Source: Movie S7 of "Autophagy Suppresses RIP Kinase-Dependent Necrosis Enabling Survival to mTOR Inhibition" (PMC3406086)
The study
The authors treat human renal cell carcinoma lines in culture with an mTOR inhibitor (CCI-779, temsirolimus), with chloroquine (CQ, which blocks lysosomal degradation and so autophagy), or with both, and test how the cells respond. RCC4 and A498 lines, with and without re-expressed VHL, were filmed under each condition.

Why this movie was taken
It is one of a set of 16 (two lines, with or without VHL, four conditions: untreated, CQ, CCI-779, both). This one is RCC4 without VHL, with 40 µM CCI-779 alone. Transmitted-light greyscale time-lapse on an inverted microscope, single panel; no fluorescent marker is described. Images were taken every 10 min for 30 h (182 frames). When the drug was added relative to the first frame is not stated. The text printed at top left appears to be stage coordinates, not a clock. No scale bar is given.

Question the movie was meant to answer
How do RCC4 cells lacking VHL behave over 30 h in CCI-779 alone, in number, shape and survival, for comparison with the other conditions?

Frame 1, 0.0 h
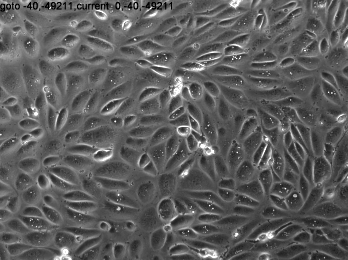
These RCC4 cells come from a clear-cell kidney carcinoma and lack VHL, the ubiquitin-ligase subunit that normally marks HIF-α for destruction. From other work, HIF therefore stays active even in normal oxygen, favouring glycolysis, lipid storage and a less epithelial form. mTORC1 normally drives protein synthesis and growth while restraining autophagy. CCI-779, bound to FKBP12, inhibits it, so cells should grow less and recycle more of their contents in lysosomes. At 40 µM, a very high dose, effects beyond mTORC1 are also possible. The movie asks whether these cells divide, stall or die when autophagy is left free to run.

At the start the cells form a nearly confluent, well-attached sheet. Most are flat spindles or polygons, aligned with their neighbours in local swirls, and a few are much larger and more spread. Some are thicker and bright-edged, perhaps loosely attached or recently divided, but no mitosis can be confirmed from one frame. Many hold refractile granules, possibly lipid droplets or lysosomal/autophagic vacuoles; phase-type contrast cannot tell which. Scattered bright clumps on the sheet are probably dead cells or their remains, so some loss preceded filming. Because the time of drug addition is unknown, this is not necessarily an untreated baseline.

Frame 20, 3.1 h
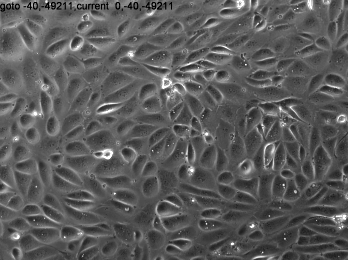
The sheet stays attached and nearly confluent but is far from static. Cells slide past one another and change between narrow, thick forms and flatter ones, so actin-driven motility and adhesion turnover continue in CCI-779. In the centre, cells now spread thinly over a broad patch; to its right, others have narrowed, leaving thin dark processes between them.

At least some cells may still be dividing. Near the lower edge, one is round at 1.7 h and double-lobed at 2.2 h, and no bright round body remains there by 3.1 h, which fits mitosis and re-spreading. Left of centre, a spindle cell rounds up by 1.7 h and becomes two unequal lobes from 2.7 h; this could be division or blebbing death. mTORC1 inhibition slows growth and G1 progression, but cells already past G1 can often still divide.

The central bright clump reshapes but persists, with no wave of detachment. Refractile granules look less conspicuous; a focus shift could explain that, so it is not evidence of autophagic clearance.

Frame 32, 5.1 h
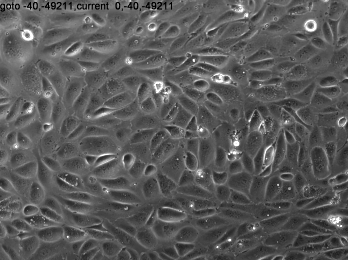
These RCC4 cells are still completing divisions in CCI-779. The round cell right of centre becomes two bright lobes by 3.8 h and merges into the flat sheet by 4.5 h; another above it rounds at 3.5 h, splits at 3.8 h and flattens by 4.1 h. That order and speed fit mitosis: the cell contracts its actomyosin cortex and loosens adhesions, an actomyosin ring cleaves it, and the daughters re-adhere.

Two more cells, in the centre and just above it, become lobed by 5.1 h, but they have not re-spread, so blebbing death remains possible. New round cells near the upper edge may be entering mitosis. The ambiguous cell left of centre now gives way to adjacent spread, elongated cells, favouring division over death.

So CCI-779 has not fully blocked proliferation. These cells probably passed G1 before inhibition took hold, or keep cycling slowly despite it; without the untreated movie, a slower rate cannot be judged. The sheet shows no widespread loss.

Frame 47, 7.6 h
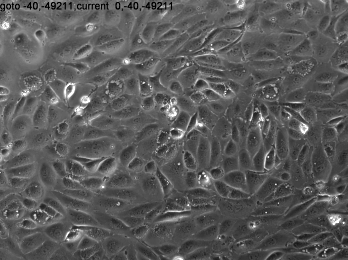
Scattered RCC4 cells are now filling with vesicles and contracting, probably the first clear sign of stress in CCI-779. In the left-centre of the sheet, fine granules around one cell's dark central region coarsen steadily from 5.1 h into a ring of refractile bodies by 7.6 h. Cells below it, near the centre and right of centre do the same, several becoming compact and scalloped. Their steady enlargement beside smooth neighbours argues against focus alone. Swollen autolysosomes would fit mTORC1 inhibition, but macropinosomes, lipid droplets or surface blebs are also possible without a marker.

Division continues, once abnormally. At upper right, a round cell cleaves at 5.6 h into three similar lobes at once, and three small cells lie there by about 6.5 h. A tripolar spindle would do this; such errors are familiar in aneuploid tumour cells, so the drug need not be the cause. At upper left, another cell cleaves at 5.3 h, and one daughter stays round until about 7 h while its sister spreads. The two uncertain lobed cells lose their bright lobes by 5.6 h, favouring re-spreading after mitosis. By contrast, a left-centre cell rounds by 6.8 h and forms irregular, unequal bodies by 7.6 h as its neighbour retracts; this may be death, though division is not excluded. Most of the sheet remains attached.

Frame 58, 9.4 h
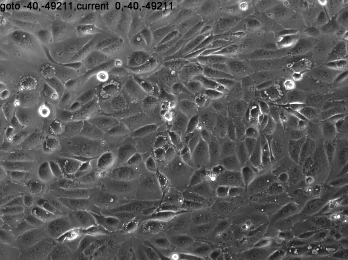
RCC4 cells are passing through mitosis at an ordinary pace in CCI-779. In the left-centre, a retracting cell rounds by 8.0 h, cleaves by 8.8 h and its daughters are flattening by 9.1 h; another, right of centre, lobes at 8.6 h and merges back by about 9.1 h. Spindle assembly, cleavage and re-adhesion therefore still work. Any slowing by mTORC1 inhibition would more likely lie in growth and G1, which this view cannot time. Two more left-centre cells have rounded by 8.6 h and remain round, probably in mitosis. The unequal bodies there at 7.6 h flatten into the sheet by 8.0 h, so my suggestion of death now looks wrong.

The vesicle-laden cells neither recover nor lyse. In one, the ring of bodies draws together into coarse crescents beside the central region, perhaps by vesicle clustering or fusion; others stay compact but attached. The stress thus persists in a minority while their neighbours divide.

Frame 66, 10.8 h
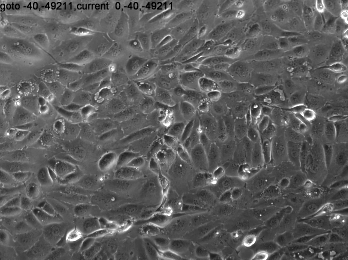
The vesicle-laden RCC4 cells now differ from one another. Right of centre, the bodies have coalesced into thick, sausage-like crescents that persist to 10.8 h, favouring fusion there. In the upper left-centre cell, crescents give way to a ring of discrete bodies by about 9.9 h and thicken again by 10.8 h, so reversible packing is as likely. At the far left, one cell's ring fades into finer granules, suggesting partial recovery, while its larger neighbour keeps its ring. Autolysosomes or macropinosomes could fuse or regroup like this; rigid lipid granules fit less well, but no marker settles it.

Division continues in CCI-779. The two round left-centre cells cleave at about 9.6 and 9.9 h, then flatten by roughly 10.6 and 10.3 h, confirming mitosis. At upper right, another becomes lobed by 9.9 h and its bright bodies are gone by about 10.6 h. New cells have rounded at right and near the lower edge, perhaps entering mitosis.

Two fates remain open: a lower left-centre cell rounds by 9.9 h and turns irregular by 10.3 h, and one right of centre rounds around 10.1 h, then becomes lobed and granular. Either could be blebbing death or an untidy division. The sheet holds.

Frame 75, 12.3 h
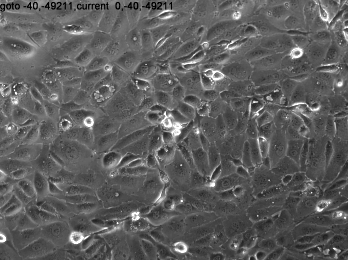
One RCC4 cell is probably dying amid continuing division. In the lower left-centre, a spindle cell draws in from 10.8 h, blebs at one end and condenses into a small lobed clump by 11.6 h that has not re-spread by 12.3 h. That resembles apoptosis, with actomyosin contraction driving blebs, though no caspase marker confirms it. To its right, a second small lobed body appears at 10.8 h and becomes inconspicuous by about 12.3 h; it may be another death or a displaced fragment.

Meanwhile, a cell below the central clump rounds by 11.9 h and becomes lobed by 12.3 h, another above centre now forms two bright bodies, and a cell toward the right, round since about 10.6 h, has two lobes at 12.1 h; all look like cleavage. Near the lower edge, two round cells become lobed by about 10.9 and 11.3 h, then lose their bright bodies, favouring division. The lobed, granular cell right of centre does so too, making death less likely there. New cells round up at upper right and near the lower edge by about 12 h.

The thick bodies in the upper left-centre vesicle-laden cell separate into a ring as the cell spreads, so reversible packing fits better there. The larger far-left cell keeps its ring, with brighter bodies, so it has not recovered.

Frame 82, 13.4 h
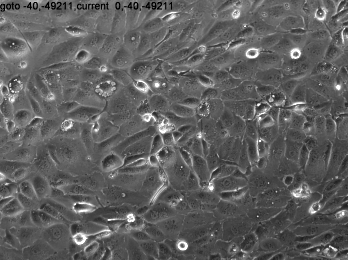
RCC4 cells keep entering and finishing mitosis about 13 h into filming, while a few others appear to be dying. In the left-centre, a cell still round at 12.3 h becomes lobed by 12.4 h, and its bright bodies thin into the sheet by 13.4 h. The paired bodies above centre flatten by 12.6 h, confirming division. New cells round up at upper right and lower left, probably disassembling adhesions for mitosis. Three others stay round throughout; slow mitosis or loss of adhesion could explain that.

The lower left-centre clump still has not re-spread, strengthening the case for death. At lower right, a granular cell condenses into a bright, irregular mass between 13.1 and 13.4 h, probably dying. A cell against the central clump rounds by 12.9 h and becomes irregular by 13.3 h, so division and blebbing death both remain possible.

The upper left-centre vesicle-laden cell keeps its ring and stays attached, so vesicle accumulation alone is not quickly lethal.

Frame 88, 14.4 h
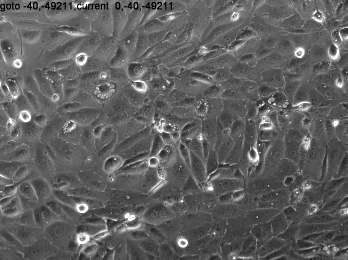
Death is becoming more frequent on the right side of the RCC4 sheet, while division continues beside it. Near the right edge, a flat cell turns into a blebbing clump by 13.6 h and a compact bright body by 13.8 h. Below and to its left, another shrinks and is a granular mass by 13.9 h. Neither re-spreads, so both are probably apoptotic, with actomyosin contraction driving the collapse. Neither showed a vesicle ring beforehand, whereas the upper left-centre ring-bearing cell stays attached; visible vesicle loading is therefore a poor predictor of death here. The lower-right mass breaks into small pieces, strengthening the case that it died.

At upper right, one round cell elongates into irregular lobes by 13.6 h, and two cells lie flat by 13.9 h, fitting rapid division. Its round neighbour stays round past 14.3 h, when its interior becomes mottled; mitotic delay or early death could explain this. Several cells at left and near the centre have newly rounded, probably entering mitosis, so CCI-779 still allows cycling.

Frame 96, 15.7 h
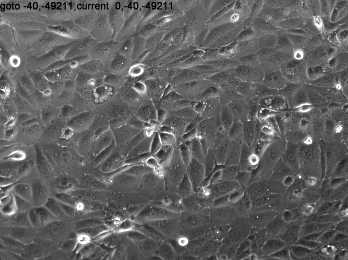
Some RCC4 cells still leave mitosis promptly after 15 h of filming, but others now stay round for hours. In the upper left, a round cell gives way to flat cells by 14.9 h; at far left, another lobes at 14.9 h and spreads by 15.6 h; at lower left, a cell rounded by 13.9 h splits into two lobes by 15.4 h. The cleavage and re-adhesion machinery therefore works in CCI-779. By contrast, the mottled upper-right cell and those near the lower edge and at lower left have been round for roughly four hours, and a far-left cell elongates at 14.9 h only to round again. Mitotic delay or lost adhesion fits these better than ordinary mitosis. Another cell, right of centre, has rounded by about 15.2 h.

The upper left-centre ring-bearing cell now holds fewer, larger bodies. Fusion or swelling of autolysosomes or macropinosomes could produce this, so fusion again looks plausible, yet the cell remains attached.

Probable deaths continue: the granular right-hand cell condenses into a compact bright clump by 14.9 h and does not re-spread. Below the central clump, another retracts by 14.9 h and becomes granular by 15.6 h, possibly dying. The surrounding sheet holds.

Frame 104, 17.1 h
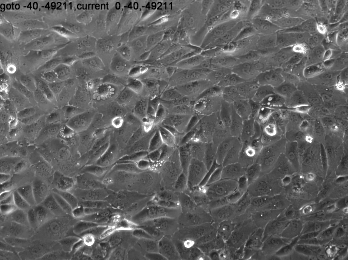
RCC4 mitosis now takes two very different courses in CCI-779. Some cells cleave quickly: at far left, a cell rounds by about 16 h, splits into two bright lobes by 16.4 h, and its daughters lie flat by 16.9 h. The round cell above centre becomes lobed at 15.9 h and flattens soon after, and the lower-left pair from 15.4 h is re-spreading. Left of centre, a spindle cell shortens from 15.9 h and is round by 16.9 h, probably entering mitosis.

Other cells stay round without cleaving. By 17.1 h the upper-right cell, one near the lower edge and one at lower left have been round for about five hours or more, and those at far left and right of centre for about two to three. Mitotic arrest, for example with an unsatisfied spindle checkpoint, would fit; so would lost adhesion, and no chromosome marker separates them. The upper-right cell turns irregular at 16.6 h and is still rough-edged at 17.1 h, perhaps trying to spread, cleaving late or blebbing.

The upper left-centre ring now contains smaller, more numerous bodies, so the coarsening I linked to fusion was not sustained; regrouping or reversible swelling fits better. Its cell and the ring-bearing cell below remain attached, again separating visible vesicle loading from rapid death. The granular remains below the central clump loosen into beads, making death more likely there.

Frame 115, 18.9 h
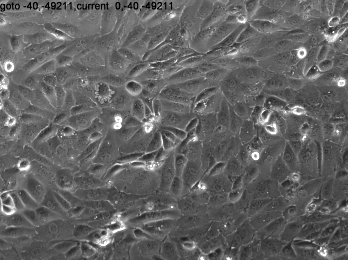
Most RCC4 cells still keep a stable, attached sheet in CCI-779, while several rounded cells follow different paths. The round cell left of centre splits into two compact, near-equal bodies by 18.9 h, about two hours after rounding. That fits cleavage, though the bodies have not re-spread, so blebbing is not excluded.

Near the lower edge, the cell that has been round since about 12 h becomes irregular from 17.4 h, opens at 18.6 h and is a single flat spindle by 18.9 h, with no furrow seen. Re-adhesion after nearly seven hours without visible cleavage fits mitotic slippage, in which slow cyclin B1 loss lets an arrested cell leave mitosis undivided (PMC3006339); restored adhesion in a non-mitotic cell would look similar. The upper-right cell elongates at 17.4 h but is round again from 17.7 h, an unsuccessful attempt to spread or divide. Those at far left and right of centre remain round; a new one at far left and an oval cell above the central clump may be entering mitosis.

The upper left-centre vesicle-laden cell keeps its ring, so that stress state is long-lived. At lower left, the long-rounded cell turns irregular and packs against the bright clump, its fate uncertain. Near the upper-right edge, a contracted cell loses its outline by 17.9 h and becomes bright and granular, fate also open.

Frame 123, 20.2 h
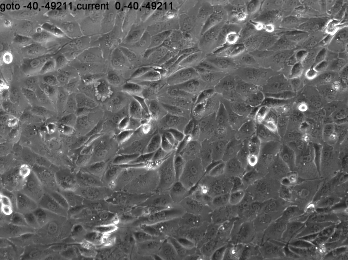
A long-delayed RCC4 cell at upper right finally re-adheres, so the block that kept it round for almost eight hours was reversible. It begins to open at 19.4 h, loses its bright rim by 19.7 h and is a darker, flatter cell by 20.1 h, with no furrow visible. A flat cell already outlined beneath it draws together at the same time, leaving two compact cells side by side; they are probably neighbours rather than daughters. Mitotic slippage or restored adhesion therefore fits better than late cleavage, and my suggestion of early death at 14.4 h now looks wrong.

Other cells still divide quickly in CCI-779: near the upper edge, one contracts at 19.1 h, is round by 19.4 h and cleaves by 20.1 h, its daughters drawing apart by 20.2 h. The left-of-centre pair also gives way to two flatter cells, favouring mitosis over blebbing. Next to the re-adhering cell, and between the centre and the upper edge, two more cells are now round, perhaps entering mitosis. One on the right has been round since 19.2 h.

Near the right edge, a compact bright cell turns granular from 19.6 h and fades into fragments, probably dead. The upper left-centre vesicle ring persists in an attached cell.

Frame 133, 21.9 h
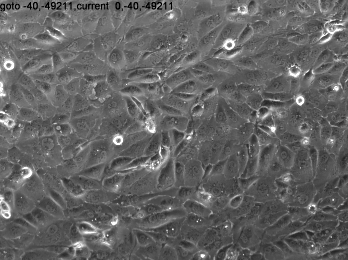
Adhesion and shape in these RCC4 cells are still reversible in CCI-779, but one contracted cell now looks close to death. At upper right, the long-rounded cell has flattened into the sheet by about 20.7 h. The neighbour that drew together beneath it contracts further, grows spiky blebs from about 20.9 h and has a round, knobbly rim by 21.9 h; early apoptosis is likely. The round cell beside them opens at 21.4 h and becomes one angular flat cell by 22 h, about an hour and a half after rounding. No furrow is visible, so transient rounding fits as well as division.

The upper-edge pair flattens by 20.6 h, confirming mitosis. The cell right of centre, round for over five hours, re-spreads into a spindle without visible cleavage, as the lower-edge cell did. Left of centre, one of the compact pair rounds again by 20.6 h and stays round; if they are sisters, lost adhesion is likelier than a new mitosis so soon.

Vesicle stress also shifts. The upper left-centre ring opens into a crescent and then looser bodies, while the vesicle-laden cell below it gives way to flatter, smoother cytoplasm, consistent with dispersal or clearance. Both areas remain attached.

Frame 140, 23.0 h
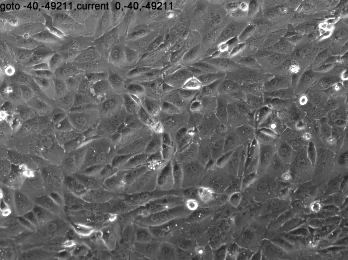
RCC4 cells are still cleaving and re-spreading within minutes after 22 h in CCI-779. Left of centre, the round cell elongates at 22.0 h, forms two lobes by 22.2 h and is nearly flat by 22.7 h, so it was in mitosis for roughly an hour and a half; my preference for lost adhesion at 21.9 h was wrong, and it was probably not a newborn daughter. Toward the upper right, another round cell splits by 22.5 h, and its daughters are flattening by 23.0 h. Below the centre, a cell contracts at 22.0 h and is round by 22.2 h, probably entering mitosis, so cells continue to reach division this late.

Death also continues beside them. The blebbing upper-right cell collapses into a compact granular clump by about 22.5 h and does not recover, making apoptosis more likely. It was attached and flat before it contracted, so its death need not follow an abnormal mitosis. At lower left, a rounded cell abruptly becomes irregular at 23.0 h, its fate open. The upper left-centre vesicle-bearing cell remains attached.

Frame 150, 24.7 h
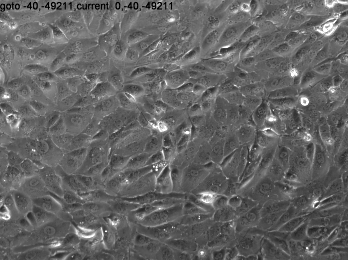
RCC4 cells are completing ordinary mitoses almost 25 h into filming in CCI-779, so rounding, cleavage and re-adhesion still run to schedule. Just above the centre, a thick, anchored cell is fully round by 23.4–23.5 h, elongates by 23.9 h, splits into two bright lobes by 24.2 h and has merged into the sheet by 24.7 h. Below the centre, the cell that rounded at 22.2 h becomes lobed by 23.4 h and flattens by 23.9 h, confirming mitosis. The lower-left cell that turned irregular also appears to give way to flat cells, favouring re-spreading, although detachment is possible.

Not every rounded cell re-spreads. The one on the right, round since 19.2 h, stays so throughout, fitting mitotic delay or lost adhesion. At far left, a cell that had been round for about nine hours is gone by 23.4 h without visible cleavage, so it may have detached. Long rounding therefore ends differently from cell to cell. The upper-right granular clump remains collapsed, supporting death.

The upper left-centre vesicle ring is no longer distinct in still-attached cytoplasm, suggesting dispersal or clearance, though degradation cannot be shown without a marker.

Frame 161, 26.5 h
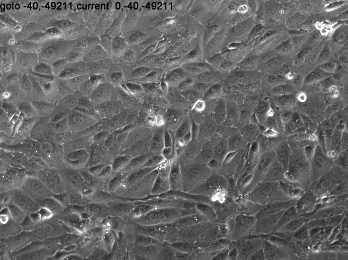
Two contracted RCC4 cells or cell groups are now probably dying without re-spreading. Near the upper-right edge, a bright mass that was already multi-lobed by about 22.9 h draws into a compact form at 24.7 h, then separates into three bright, ring-like bodies from about 25.4 h. Their size suggests rounded cells or large fragments rather than small blebs. Below and right of centre, another cell, contracted since about 23 h, stays anchored and compact until 26.2 h, then breaks into a knobbly mass by 26.5 h. That abrupt last step fits apoptotic actomyosin contraction, though without a death marker it is not proven. The small dark cell beside it turns ragged in the same half hour, perhaps starting to die too.

Adhesion remains dynamic elsewhere in CCI-779. Above and right of centre, a cell is round at 25.2–25.5 h, becomes beaded at 25.7 h and has flattened by 25.9 h, probably a fast division. Right of the central clump, another contracts from 25.4 h and stays round with a thin tail, perhaps entering mitosis. The long-rounded right-hand cell has still neither divided nor spread.

The beaded remains below the central clump become more tightly packed between living neighbours, which continue to cover the substrate.

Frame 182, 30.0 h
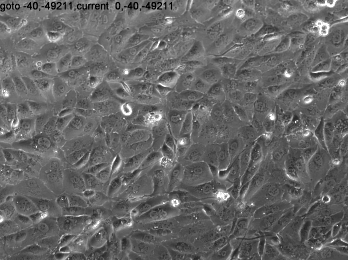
Clear cleavage becomes hard to find in the last hours, although RCC4 cells still round up in CCI-779. At lower left, a cell bright-rimmed by 27.5 h contracts at 28.5 h and is dumbbell-shaped at 28.7 h, but relaxes into an elongated body without two daughters clearly separating; division, failed cleavage and transient blebbing all fit. Left of the central clump, another rounds by 28.2 h and is oval at 30.0 h, perhaps nearing anaphase. Fewer cells entering mitosis would suit restrained growth, but crowding and chance could do the same.

Other rounded cells do not cleave. The one right of the clump stays round for about four hours, then gives way by 30.0 h to a faint granular patch: late flattening or detachment. The right-hand cell, round since 19.2 h, briefly deforms and then shrinks, probably failing.

Death continues locally. Beside the cell that collapsed at 26.5 h, the ragged neighbour condenses into a compact bright body by 27.2 h and fades to fragments by 29.5 h, so two adjacent cells probably died within an hour. The upper-right cluster stays rounded. A small lobed body appears below centre at 29.0 h, fully formed between two frames, and is more likely a detached dead cell that settled there.

The sheet finishes nearly confluent, with scattered losses and flat, well-spread cells.

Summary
These RCC4 cells lack VHL, so HIF should stay active, while CCI-779 should restrain mTORC1-driven growth and release autophagy; neither pathway is reported here. The cells form a nearly confluent, motile sheet at 0 h and still do at 30 h. Many round up, cleave and re-adhere within one to two hours, with clear examples at 3.8–4.5, 8.0–9.1, 16.2–16.9 and 23.4–24.7 h. One cell divides three ways at 5.6 h. Clear cleavages become hard to find after about 26 h.

From 5.1 to 7.6 h a minority of cells fill with refractile vesicles, which form rings or crescents around a dark central region. By 15.7 h fewer are distinct, and none is obvious at 30 h. One cell stays attached as its vesicles regroup and, by 24.7 h, become indistinct.

From about 11–12 h, at least six cells stay round for more than five hours. Three re-spread without visible cleavage, one vanishes, one shrinks and one packs into a bright clump.

Probable apoptotic collapses appear from about 11 h, more often on the right around 13–15 h, and continue to 27.2 h. They remain scattered.

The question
Cells lacking VHL largely survive 30 h in CCI-779 alone: they stay attached, crawl and divide, with scattered probable deaths and no wave of detachment. Comparing 0, 15.7 and 30.0 h shows the sheet's persistence; 8.0–9.1 and 23.4–24.7 h show division; 13.6–14.9 and 26.2–27.2 h show death.

The companion movies of the same line put this in place. The untreated sheet is denser from the start, stays confluent and also contains bright clumps and cells that stay round for hours, so neither scattered death nor long rounding can be blamed on CCI-779. Chloroquine alone opens gaps by 23–30 h, and the combination leaves mostly rounded, detached cells. CCI-779 alone is therefore the mildest of the three treatments. This fits melanoma work in which temsirolimus induces autophagy and blocking autophagy raises its toxicity (PMC3559441).

The movie answers the question partly. Cells were not counted, the films differ in starting density and contrast, death has no marker, and the time of drug addition is unknown. Whether the drug slows division or adds a little death remains open.

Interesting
First, vesicle loading appears within a few hours, then wanes, and cells that died showed no ring beforehand. No comparable ring is obvious in the untreated movie, while vesicle-laden cells also appear by about 12 h in VHL-expressing cells given CCI-779. It may be a tolerated, drug-linked response that does not require VHL loss, perhaps involving autolysosomes or macropinosomes. I am confident of the rise and fall, moderately of the drug link, not of vesicle identity. LC3/LAMP1 imaging, dextran uptake and a lipid dye, with vehicle controls, would test it.

Second, the long-rounded cells often survive. An upper-right cell is round for almost eight hours and a lower-edge cell for nearly seven, and each re-spreads with no furrow seen. Mitotic slippage would explain this, but loss and recovery of adhesion would too. Confidence in the long rounding is high, in arrest low to moderate. H2B-labelled chromosomes with a cyclin B1 reporter, in treated and untreated cells, would test it.

Third, cell edges lose their bright halo during the first seven hours, by about 15% here against about 7% untreated, and many cells look flat with clear nuclei at 30 h. Reduced cell volume or stronger spreading under mTOR inhibition could explain this, but focus drift could too; confidence is low. Volume measurements and confocal height, with and without drug, would separate these.

